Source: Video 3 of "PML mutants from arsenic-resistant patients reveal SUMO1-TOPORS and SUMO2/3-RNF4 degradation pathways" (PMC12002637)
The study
The authors study PML, the protein targeted by arsenic therapy in acute promyelocytic leukemia. They take human U2OS cells lacking their own PML (PML -/-), add back YFP-tagged PML-V, either wild-type or carrying a missense mutation found in patients with arsenic-resistant disease (A216T or L217F), and film them with or without 1 μM arsenic.

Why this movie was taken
It is the untreated (no arsenic) recording of the A216T cells, for comparison with arsenic-treated A216T cells and with the other PML forms. Single panel. Green is YFP fluorescence, reporting YFP-PML-V; the bright spots are PML nuclear bodies. Cell and nuclear outlines are not marked. Live widefield imaging at 37°C, 40× objective; 5 z-planes 2 µm apart, deconvolved and shown as a maximum intensity projection. Images every 15 min over 15 h; no clock is printed in the two frames seen. Scale bar 5 µm.

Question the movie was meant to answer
How do the number, size and brightness of the YFP-PML bodies behave over 15 h in A216T cells without arsenic?

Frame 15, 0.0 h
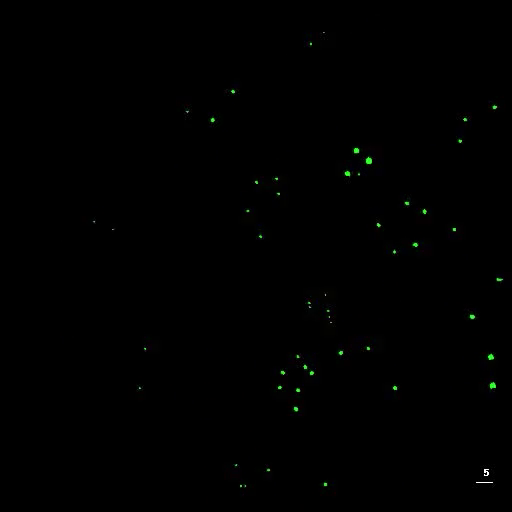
Each cluster of foci is probably one U2OS nucleus in which A216T YFP-PML-V has assembled into PML nuclear bodies. These cells lack their own PML, so every body is built on the mutant protein. From other work, PML multimerises through its RBCC region into a shell, and SUMO conjugation and SUMO-binding motifs help recruit partners such as SP100 and DAXX. PML-V also self-associates through its own C-terminus and exchanges slowly, which favours long-lived bodies. Arsenic normally engages cysteines in B-box 2, beside A216, driving SUMOylation, RNF4-dependent ubiquitination and proteasomal degradation. With no arsenic here, the movie tests the mutant bodies' own stability.

At the start, A216T PML-V clearly can form bodies: roughly 45 compact foci, mostly about 1 µm across, lie in groups of about two to seven, each spread over a nucleus-sized area. Cells differ: one nucleus holds three large, bright bodies plus a small one, while another has only faint specks, probably reflecting different expression levels or cell-cycle stage. Almost no diffuse nucleoplasmic PML is visible, suggesting that most of it is in bodies, although deconvolution and display contrast could hide a dim soluble pool. One frame cannot show turnover.

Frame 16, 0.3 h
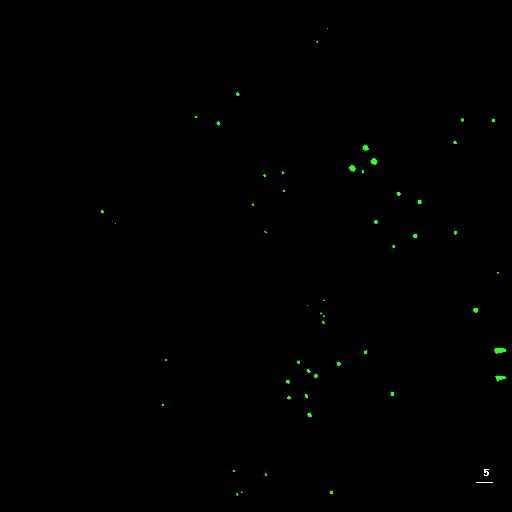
The A216T PML-V bodies persist through these first 15 minutes while the nuclei carrying them move. Nearly every body can be matched to its earlier self: the seven-body nucleus keeps its arrangement but turns about 14° anticlockwise, its lower bodies shifting about 4 µm while its top one moves less. The sparse pair at lower left travels together by roughly 7-8 µm. Such coordinated shifts fit migrating cells and rotating nuclei rather than bodies roaming independently. In other work, PML bodies show only restricted local motion within the nucleus (PMC6721746).

One grouping deserves revision: in the cluster of six, five shift together while the outlying one moves the other way, so it probably belongs to a neighbouring nucleus.

I see no clear fusion, splitting or dissolution. The faintest specks change in visibility, but focus or the display threshold could explain that. Two large bodies at the right border were compact at 0 h and are stretched now that they reach the edge, so they are probably real bodies leaving the view and distorted there by processing. Stable bodies alone cannot distinguish slow turnover from balanced synthesis and loss.

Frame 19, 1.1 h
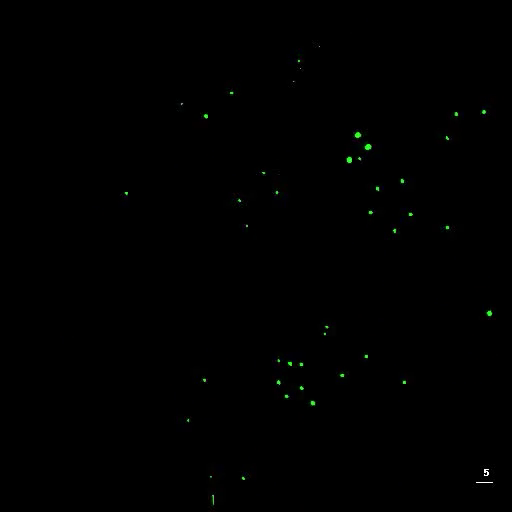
Untreated A216T PML-V bodies hold together while their nuclei migrate and turn. The seven-body nucleus rotates by about 25° with its pattern nearly intact, and the five-body group turns by a similar amount. The lower-left pair turns the opposite way while its two bodies move about 9 and 13 µm in roughly half an hour, so this is not rotation of the whole field. In other cells, cytoskeletal forces acting through LINC complexes turn nuclei. The preserved spacing suggests that chromatin confines the bodies. The outlier of the former six-body cluster does not turn with the five, supporting a separate nucleus.

The three largest bodies persist without clear dimming. Small bodies are less constant: the compact group of about five specks becomes four, then two. Fusion, disassembly or loss below the display threshold could explain this. Much of the lower overall count comes from such faint specks and bodies near the edges, probably leaving view, so it is not evidence of general PML loss.

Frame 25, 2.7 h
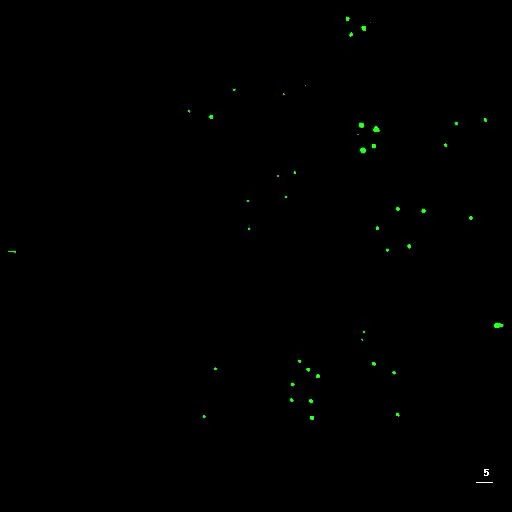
The established A216T bodies remain assembled while their nuclei rock back. The seven-body nucleus, which had turned anticlockwise, now turns about 25° clockwise, and the five-body nucleus reverses by about 30°, each keeping its full set. The nucleus with three large bodies turns about 25° the other way, so the nuclei rotate independently.

That nucleus shows the clearest change in the bodies. Its small fourth body gradually becomes larger and brighter beside three persistent neighbours, its signal rising nearly threefold, while tiny specks come and go nearby. The fourth body is probably accumulating PML-V, by subunit addition or by absorbing a small body, although a shift in focus could contribute. One large body now looks lobed, which could be contact with a speck or overlap in projection.

A new group at the top is a nucleus entering the view, not new assembly. The solitary body on the left drifts outward and then is no longer seen; disassembly or loss of focus could explain it. Nothing here indicates general PML loss without arsenic.

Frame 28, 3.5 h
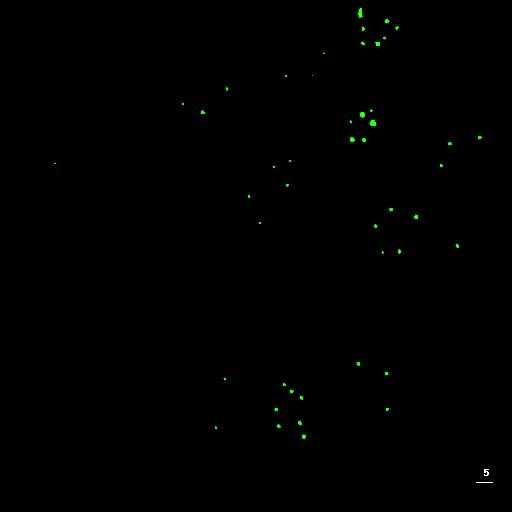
The nucleus with three large A216T bodies is changing its set of bodies while the field as a whole stays stable. Its faint speck brightens into a definite small body, and a second small one is seen by 3.0 h. Both persist to 3.5 h, when one large body looks smaller. PML-V may be redistributing between bodies, but I see no splitting, and the nucleus also turns about 20° clockwise, so tilt or focus could produce the same picture. The fourth body has stopped growing, which weakens the earlier suggestion of steady PML-V accumulation.

At lower right, two small bodies dim and then are no longer seen, although their three larger neighbours persist. Disassembly, merging or loss of focus could explain this.

The seven- and five-body nuclei keep all their bodies. The seven-body nucleus rocks about 8° clockwise and then about 17° back, while the five-body nucleus turns only about 5°.

The top group rises from three clear bodies to seven, probably mostly because its nucleus moves further into view.

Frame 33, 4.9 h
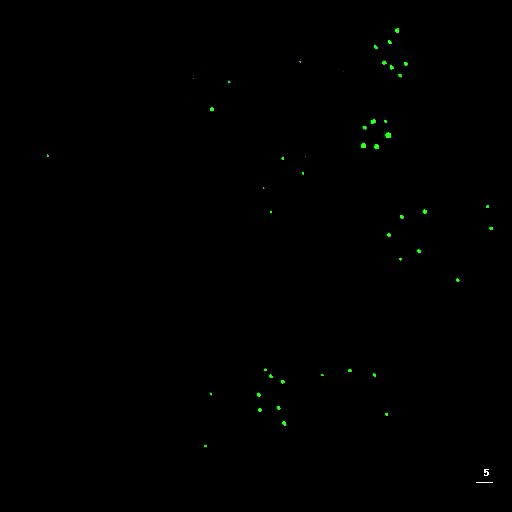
The A216T bodies still show no general loss, and the nucleus with the largest bodies gains visible PML-V. All six of its bodies persist. The small left one nearly triples its signal and the formerly stalled fourth rises by about two thirds, while the upper large one looks only slightly smaller by 4.9 h. The gains exceed that loss, so simple sharing among these bodies cannot account for them. Addition of PML-V from the nucleoplasm is probable, but tilting could also alter apparent brightness.

At lower right, faint specks reappear beside the three persistent bodies, become a close pair, and are finally seen as one brighter body. Fusion is plausible, but focus could explain it. This return, and that of the solitary left body, favour loss of focus over dissolution in my earlier notes.

The five-body nucleus turns only about 15° anticlockwise, mostly early, while the seven-body one shifts about 7 µm with almost no net rotation. The right-hand trio travels over 20 µm, with one body probably leaving view. The top nucleus, now fully in view, keeps seven bodies, supporting entry rather than assembly.

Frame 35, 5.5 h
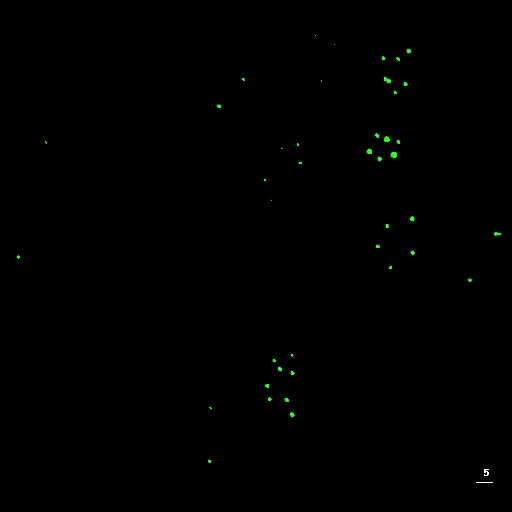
One nucleus drops out of view as a unit, while A216T PML-V bodies persist elsewhere. At lower right, the four-body group tightens by 5.2 h, its left bodies moving toward the others, and by 5.5 h all four are gone. Intact neighbours argue against field-wide defocus. The cell probably rounded or lifted out of the imaged depth, possibly entering mitosis, since simultaneous dissolution within 15 minutes seems less likely. Without a DNA or cell outline, I cannot tell.

The nucleus with the largest bodies turns about 30° and keeps all six. Its upper large body looks large again while a lower one looks smaller; this reversal favours tilt over the PML-V redistribution I suggested.

In the top nucleus, two neighbouring bodies close from about 2.5 to 1.2 µm and touch, through contact or projection overlap; fusion is not yet shown. The seven-body nucleus gains a faint eighth spot, newly focused or newly assembled. The five-body nucleus barely turns.

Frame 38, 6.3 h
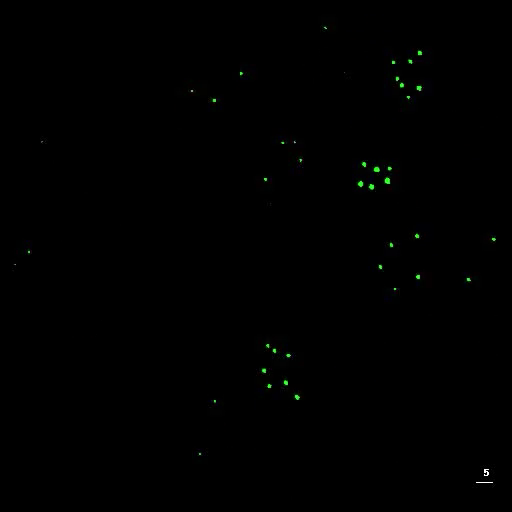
Two A216T PML-V bodies touch and part without merging, while the established bodies persist and their nuclei travel. In the top nucleus, the touching pair is already separate by 5.7 h and stays about 2.3 µm apart at 6.3 h. The earlier closeness was therefore contact, or overlap in projection, rather than fusion.

The eighth spot in the seven-body nucleus is gone by 6.3 h, with only scattered specks in between, so it was probably a brief focus change or a short-lived speck; the original seven remain and turn about 10°. The nucleus with the largest bodies moves about 9 µm with all six. The five-body nucleus moves about 6 µm with little turning, but one body shifts about 2 µm along its length. Nuclear deformation or tilt is a likely cause, though local chromatin movement is possible.

The lower-right group has not returned about half an hour after it was first missed, leaving mitosis, cell lifting and true loss unresolved. Surviving neighbours still argue against general PML loss.

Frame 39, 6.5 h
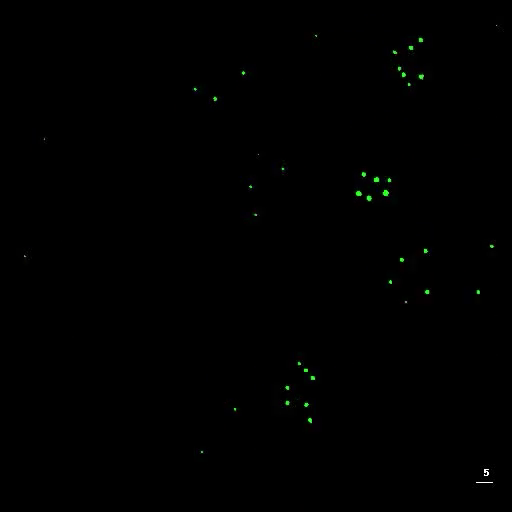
The A216T PML-V bodies hold their numbers in all four best-populated nuclei, while the nuclei move independently. The bottom seven-body nucleus travels about 9 µm in 15 minutes and turns about 15-20°, faster than it has recently. The five-body nucleus shifts about 5 µm without turning, and the six-body nucleus moves about 3 µm the same way. The top nucleus moves the opposite way, ruling out stage drift as the whole cause. Its formerly touching pair stays about 2 µm apart, further support against fusion.

In the central group, one body brightens while one neighbour dims and another is lost. Because the group also shifts about 5 µm, changing depth probably explains this better than PML-V exchange, though dissolution of the lost speck remains possible. Similarly, the smallest body in the five-body nucleus dims while its neighbours hold.

The lower-right group is still missing in the fourth recorded time point since it vanished, so its fate remains open.

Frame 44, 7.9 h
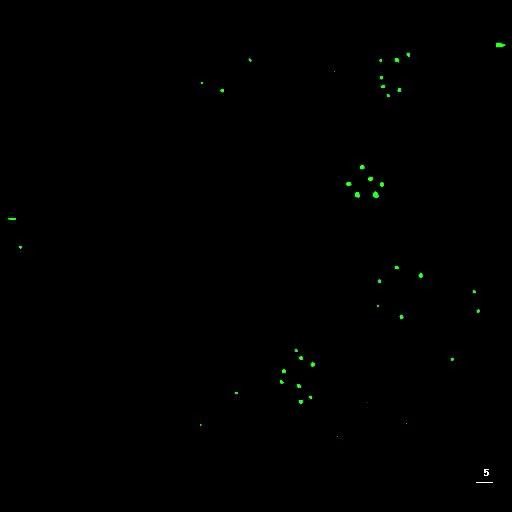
The A216T bodies persist in the well-populated nuclei, but the small central group gathers and then disappears. Its three dim bodies at 6.5 h give way by 6.8 h to one body about twice as bright as any of them and one faint speck, so most of the group's signal is kept. By 7.1 h a single body lies about 12 µm away, and none is visible at 7.6 or 7.9 h. Coalescence at entry into mitosis would fit, since PML bodies in mitotic U2OS cells become more mobile and aggregate (PMC6721746). Tilt or cell lifting remains possible, and I cannot be sure that the displaced body is the same one. Intact neighbours argue against general PML loss.

Rotation comes in bursts: the five-body nucleus turns about 40° by 7.1 h, then nearly stops, while the six-body nucleus does most of its roughly 25° turn later. The seven-body nucleus swings one way and then back.

That last nucleus gains a small eighth body by 7.1 h, which persists and nearly doubles its signal by 7.9 h while its neighbours stay level. This favours growth, though a hidden body tilting into focus is possible. The right-hand trio's missing body is back by 7.6 h as its nucleus moves inward, supporting exit from view. A few barely visible specks appear toward the bottom.

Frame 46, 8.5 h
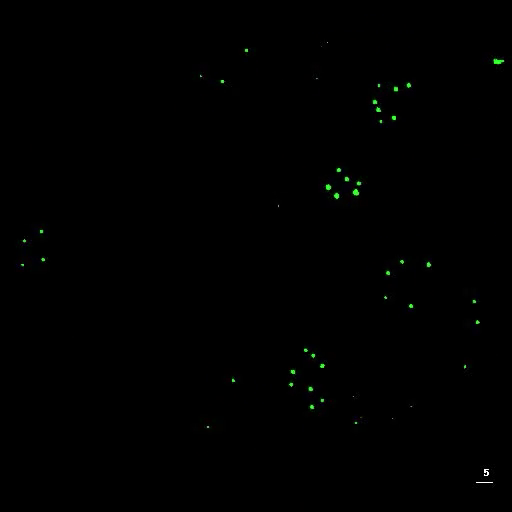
The A216T PML-V bodies persist in their sets while a nucleus enters the field at the left edge. At 7.9 h it shows one body plus a stretched signal at the border; by 8.2 h these are two compact bodies, and by 8.5 h two more have followed behind them. The leading pair keeps its roughly 8-9 µm spacing, so this is cell migration, not new assembly. The stretched border signal was therefore a real body distorted at the field edge.

The top nucleus moves about 8 µm and turns roughly 10° with all seven bodies, while the six-body nucleus moves about 7 µm and turns about 10° back. The five-body nucleus barely turns. The eighth body in the bottom nucleus has now lasted about an hour, so it is not a brief speck.

Where the lower-right group vanished, one definite small body and several faint specks are now seen. A cell settling back into focus or PML reassembling after mitosis could explain this; without cell outlines I cannot choose.

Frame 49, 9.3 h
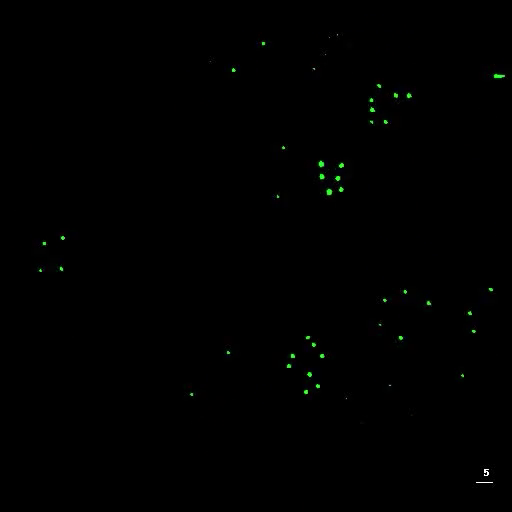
The A216T PML-V bodies keep their sets while one nucleus makes the fastest turn yet: the six-body nucleus rotates about 60° in roughly half an hour, all six intact. Chromatin probably carries them as the cytoskeleton turns the nucleus. The bottom nucleus swings about 20-25°, then about 30° back, keeping all eight, and the neighbouring pair does much the same. Its eighth body gains about 60% in signal while the other seven barely change, which supports growth by PML-V addition. The five-body nucleus travels about 9 µm, turning mainly late, and the left-edge nucleus moves inward with its four bodies.

On the right, a body appears by 9.0 h and then shifts with the nearby pair, so it probably shares their nucleus. A body held nearly the same place relative to that pair when it lay at the border at 8.2 h, so a known body returning to view is likelier than assembly. Beside the six-body nucleus, two small bodies brighten about 14 µm apart, near where the central group was lost; one cell settling into focus or two daughters would fit, but I cannot link them.

The small body suggesting the lower-right group's return is lost by 9.3 h, leaving faint specks, so recovery remains unproven.

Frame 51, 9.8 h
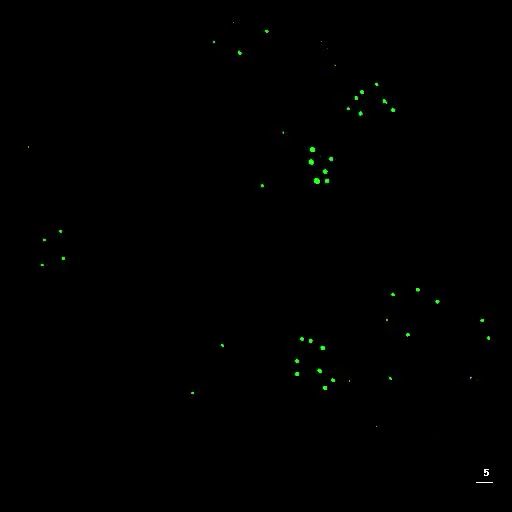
Neighbouring nuclei turn in opposite senses while keeping their A216T PML-V bodies. The top nucleus rotates about 30-40° clockwise, mostly by 9.5 h, with all seven bodies keeping their spacing. The bottom nucleus turns about 25° the other way over the half hour with all eight, and the five-body nucleus rocks by about 10° and partly back. The six-body nucleus slows to about 15°; its right-hand bodies look smaller while the lower-left one looks larger, probably from tilt rather than PML-V exchange.

At the upper left, a faint speck becomes a definite small body by 9.5 h and then travels with the nearby pair, suggesting a shared nucleus. Focus or assembly could explain it. On the right, the uppermost body turns with its neighbours at 9.5 h, then is lost at 9.8 h though still expected inside the field, so focus change or dissolution is likelier than exit.

One small body reappears where the lower-right group vanished, but its recovery remains unproven.

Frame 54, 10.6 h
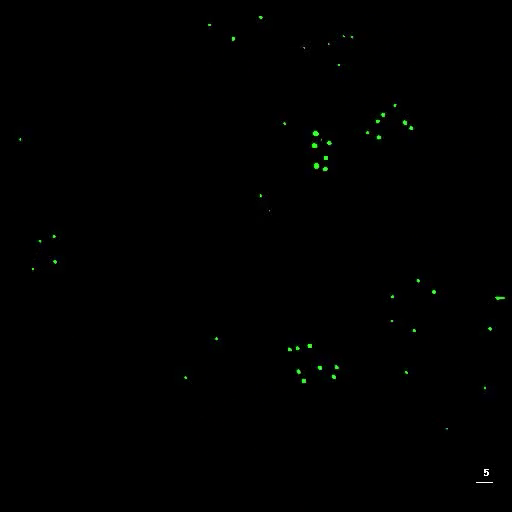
The established A216T PML-V bodies persist while three nuclei turn in the same sense. The eight-body nucleus adds about 30° anticlockwise, continuing its earlier turn. The five-body nucleus turns 15-20°, mostly by 10.4 h, and the top nucleus turns less than 10° while migrating about 8 µm; all keep their sets.

Near the top, three faint specks become about seven by 10.4 h, then five by 10.6 h, some brighter, within a nucleus-sized area well inside the field. A cell settling into focus or new assembly, perhaps after mitosis, could explain this.

The two small bodies beside the six-body nucleus separate steadily from about 17 to 22 µm, so my earlier suggestion of one cell now looks unlikely. That nucleus keeps a seventh speck in place, brightening and then dimming, probably near the detection limit.

On the right, one body probably exits while another appears at the border. Specks at lower right still come and go, so recovery there remains unproven.

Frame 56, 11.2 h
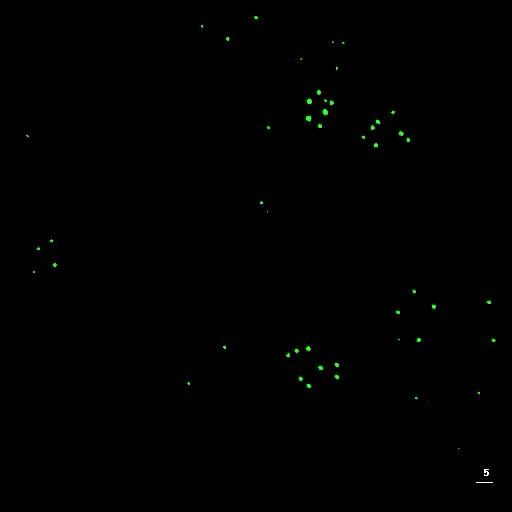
The A216T PML-V bodies persist in their sets, and one nucleus now makes a long move. The six-body nucleus migrates about 13 µm in half an hour and turns about 15° clockwise, while the neighbouring seven-body nucleus drifts about 2 µm the opposite way. Its pattern also widens, with some bodies moving 2 µm farther apart, so the nucleus is probably flattening or tilting. Its seventh speck keeps its place and brightens into a clear small body, which fits growth by PML-V addition or a hidden body coming into focus.

The pair left of the eight-body nucleus swings about 35° and then most of the way back, keeping about 14-15 µm between them, so they probably share a rocking nucleus. The right-hand border body becomes compact as it moves inward, confirming a real body entering.

The two small bodies beside the six-body nucleus have stopped separating, which weakens my case for separate cells. At lower right, two faint bodies travel in parallel by 7-8 µm, so they are probably real, though recovery of the lost group remains unproven.

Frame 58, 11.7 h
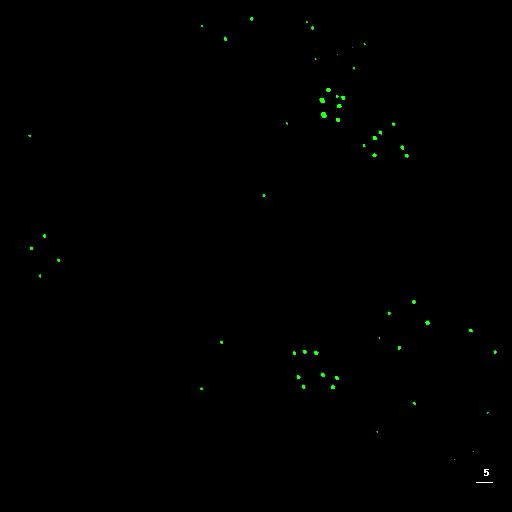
The A216T PML-V bodies persist in every well-populated nucleus as several nuclei reverse their turns, so they are rocking rather than rotating steadily. The eight-body nucleus swings about 20° clockwise after its earlier anticlockwise turn, and the seven-body nucleus with the largest bodies goes back 10-15° anticlockwise while moving about 4 µm. The five-body nucleus turns 22-24° clockwise. Fluctuating cytoskeletal forces on nuclei could produce this, with chromatin holding the bodies in place.

The left-edge nucleus turns about 20° anticlockwise and its four bodies spread apart by about 1.5 µm, probably through flattening or tilt, which could also explain its dimmest body brightening. The pair beside the eight-body nucleus turns again at a constant 15 µm, strengthening the case for one nucleus.

Near the top, the dim bodies shift together by 5-6 µm, as expected for one nucleus. A new close pair beside them may have entered, come into focus or assembled. Changing specks leave the lower-right group unresolved.

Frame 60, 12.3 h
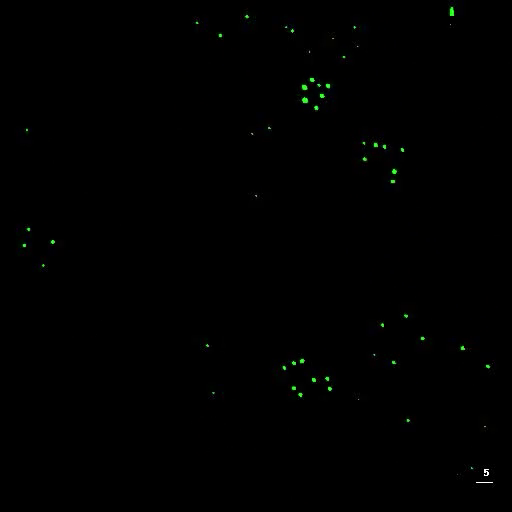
Two A216T PML-V bodies again touch without merging, while their nucleus makes the largest turn of this interval. The nucleus beside the large-body one rotates about 40° clockwise, somewhat faster after 12.0 h. Its neighbouring bodies close from about 2.4 to 1.5 µm by 12.0 h, then stand 2.5 µm apart with all seven bodies kept, so this was contact or projection overlap during tilt. The large-body nucleus stays put at first, then moves about 6 µm away with little turning; its smallest body dims, probably through focus.

The left-edge nucleus adds about 30° anticlockwise, mostly early, so my rocking description does not fit every nucleus. The eight-body nucleus turns about 15-20° anticlockwise, mostly late, whereas the five-body nucleus shifts about 5 µm almost without turning.

Near the top, the close pair travels in a different direction from the dim group, suggesting a separate nucleus. A stretched border signal at upper right is probably a body entering. There is still no general PML loss.

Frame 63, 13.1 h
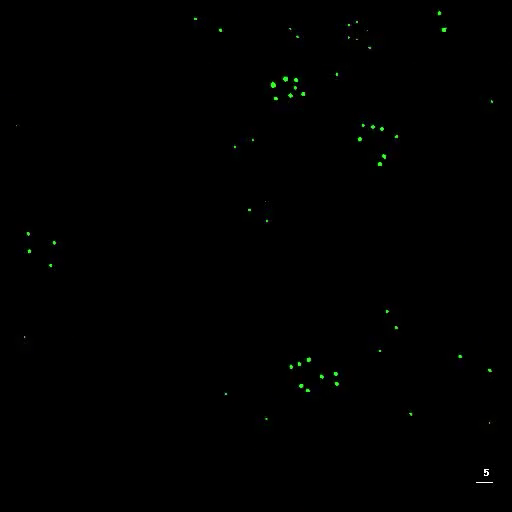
The A216T PML-V bodies persist in most nuclei, but the five-body nucleus changes. It still has five at 12.5 h and only three by 13.1 h, spaced about 25-30% closer in nearly the same pattern. The lower-right group also tightened before it vanished. Cell rounding, perhaps before mitosis, or tilting could hide the other two, though dissolution remains possible.

The large-body nucleus turns about 50° clockwise and moves about 9 µm, mostly after 12.5 h. Its dimmed smallest body brightens again, supporting a focus change. The eight-body nucleus rocks about 10° and back. The pair beside it turns about 50° anticlockwise at a constant 14 µm, strong evidence for one nucleus.

Two faint bodies beside the large-body nucleus disappear at 12.5 h, then return with the same 5 µm spacing, so loss of visibility fits better than dissolution. At upper right, the stretched signal resolves into compact bodies entering the field. The dim top group now shows six specks; focus or assembly could explain this.

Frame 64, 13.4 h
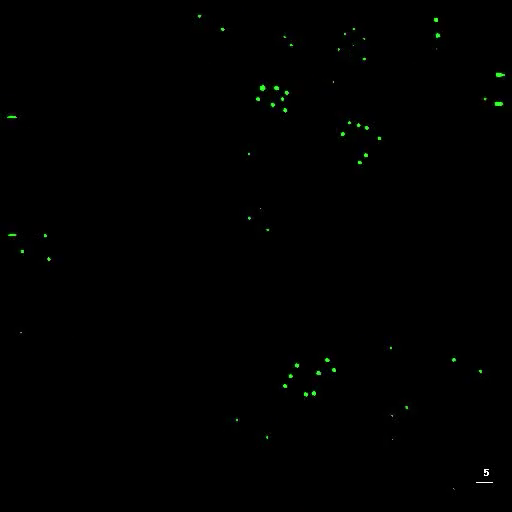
The five-body nucleus is still losing visible A216T PML-V bodies: three become one in 15 minutes, after five had become three. This stepwise drop, following the earlier tightening, fits a cell rounding up or lifting out of the imaged depth, perhaps before mitosis. Genuine dissolution remains possible, but would have to be confined to this cell.

The other well-populated nuclei keep their bodies while turning. The eight-body nucleus rotates about 35° anticlockwise and its row of three stretches from roughly 5.6 to 7 µm, probably through flattening or tilt. The large-body nucleus turns 25-30° clockwise, and its seven-body neighbour about 10°. Both move about 5 µm the same way.

The pair beside the eight-body nucleus closes from 14 to 10 µm without turning, so my "strong evidence" for one nucleus is weaker. The dim top group keeps all six specks as it shifts together, supporting real bodies in one nucleus. The left-edge nucleus moves back toward the border, while other bodies probably enter at both sides.

